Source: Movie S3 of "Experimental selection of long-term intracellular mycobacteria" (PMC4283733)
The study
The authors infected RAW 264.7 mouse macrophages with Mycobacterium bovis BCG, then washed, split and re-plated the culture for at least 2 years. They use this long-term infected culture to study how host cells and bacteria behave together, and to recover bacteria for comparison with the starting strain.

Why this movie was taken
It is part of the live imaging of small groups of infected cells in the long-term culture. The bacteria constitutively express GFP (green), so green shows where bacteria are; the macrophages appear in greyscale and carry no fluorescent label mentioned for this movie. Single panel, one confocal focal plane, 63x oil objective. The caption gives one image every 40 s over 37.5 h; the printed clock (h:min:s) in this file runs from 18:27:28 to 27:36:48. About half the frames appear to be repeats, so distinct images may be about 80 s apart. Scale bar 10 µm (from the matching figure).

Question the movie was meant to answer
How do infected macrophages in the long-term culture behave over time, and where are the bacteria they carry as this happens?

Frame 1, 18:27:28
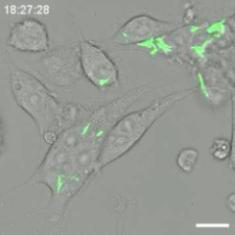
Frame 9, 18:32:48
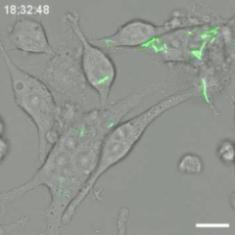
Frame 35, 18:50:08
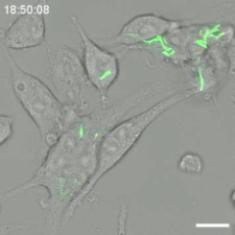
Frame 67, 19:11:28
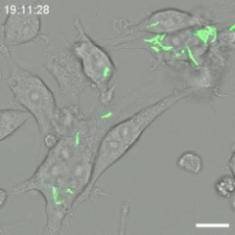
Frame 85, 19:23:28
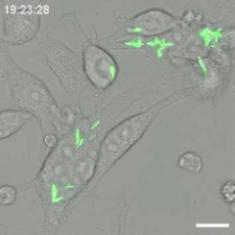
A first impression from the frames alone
Single bacilli make repeated excursions from the upper group toward the same process, and one does so again after division. Seen: a lone rod separates from the upper group near 18:32, 19:11, 19:30, 20:00, 22:22 and 23:26-24:27, usually into the broad process facing the heavily loaded cell, and several times returns. After division, one signal again lies about 8 µm from the upper daughter's group (26:43-27:27). The lower group stays mostly together, with one short outing at 21:33-21:55. The notes describe these trips separately and do not ask why they recur. Inference: individually enclosed bacilli may be motile cargo while clumped bacilli are not, or that side may hold a particular microtubule array. It is not known whether the same bacillus repeats the trips.

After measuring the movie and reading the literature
One bacterium rides along a macrophage arm
In one large infected macrophage, one of eight apparent trips was clearly real movement: a bacterium went about 13 µm out along a cell arm and came at least 6 µm back, at a speed like that of ordinary small phagosomes, while the other trips were partial, ambiguous or focus-related.

What cannot be tested comes first. The movie has one focal plane and no label for phagosome membrane or cytoskeleton, so whether these bacilli are enclosed cargo, and what carries them, is open. The other two movies are too coarse in time and too crowded to show whether the behaviour repeats.

A large macrophage with three nuclei carries two bacterial groups, one on each side of the nuclei. Of eight apparent upper-side trips in this one cell and its daughter, one is secure. From 19:58 a rod moved 13.4 µm along the broad process in 9.3 min, reversed, and came at least 6.2 µm back in 5.3 min. By eye it came further, then merged with a rod already sitting near the group, so the exact end of the return is uncertain. The hand-linked track is 4.7 µm wide along the arm and 0.4 µm across it; shuffled frame order gives paths three times longer, p<0.0001. The parent group stayed nearly still. Drift, cell movement or unrelated bacilli crossing the focal plane are poor explanations.

The other seven are weaker. A 4 µm trip at 18:27 fails the order test (p=0.12). The 19:10 rod appears already outside, and its return is marginal (p=0.045 among three tests). At 19:20-19:30 identities are ambiguous; at 19:47 a spot is brief; at 22:15 a rod fades without return. At 23:26-24:27 the group moves away from the rod. After division, a spot about 8 µm out blinks near one place, as a parked bacillus going in and out of focus would.

Before 23:03, detached signal beyond 5 µm occurs in 29 of 187 upper frames and 2 of 192 lower frames. That fits mobile singles and still clumps, but these frames are not independent and come from two groups in one cell. The lower group also released a rod, into the lower arm, and one upper signal appeared beside the nuclei. Cell shape is enough to explain the usual direction.

The median speed, 1.3 µm/min, is somewhat below the 1.9-2.5 µm/min of bead phagosomes in macrophages, where small ones commonly travel outwards again and large ones rarely do. The source paper uses this movie for division and inheritance only.

Conclusion: probably ordinary two-way phagosome transport, seen clearly once. A recurrent shuttle, return to the same route after division, and anchoring by clumping are not shown.

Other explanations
1. Stationary bacilli crossing the single focal plane: about 3% for the secure trip (ordered path); about 60% for the post-division spot; possible for the first appearance at 19:10 and the loss at 22:30. Needs z-stacks, not available.
2. Group or cell movement: upper and lower groups share movement (r=0.92, range 8.6 µm), but the group was nearly still in the secure trip. Explains much of 23:26-24:27.
3. Actin-based or retrograde-flow carriage rather than microtubules: not excluded, about 30% within transport; PMC5719076 assigns small-phagosome motion largely to actin. Needs drugs.
4. Free cytosolic bacillus with an actin tail: about 3%; BCG lacks ESX-1 (established knowledge).
5. Overlapping neighbour cell owns the process: about 10%; borders are faint.
6. Special upper side or attraction to the loaded neighbour: untested; geometry is sufficient.

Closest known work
Nearest, PMC5719076 (opened): beads in J774 macrophages; 82% of 1 µm phagosomes show strong outward transport after reaching the nucleus, 6% of 3 µm ones; instantaneous speed 1.9-2.5 µm/min. Same: two-way travel and order of speed. Differs: beads, fresh phagosomes. Left as new: only one clear example with a bacillus in long-term BCG infection.
PMC5133439 (opened): single versus shared M. abscessus phagosomes by electron microscopy; no motility in passages read.
PMC11423910 (opened): tracking workflow for single phagosomes; passages read do not report out-and-back trips.
PMC11130734 and PMC5954897 (abstracts only): isolated phagosomes or beads moved both ways in vitro.
Searches 28, 29, 32, 33 showed no tracking of single against clumped mycobacteria.

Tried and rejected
Automatic angles flipped when the lone rod was the largest blob and were folded to one direction; this forces rightward values, so they do not test left against right. Gaps after f415, including 13.4 µm at f577, rejected because groups move and blobs cross the dividing line. One identity across trips could not be kept. Order test failed at f1-13 and was marginal at f65-77. The main order test was not rerun without the by-eye and merged end points. Movies S1/S2 too sparse and crowded to test repetition.

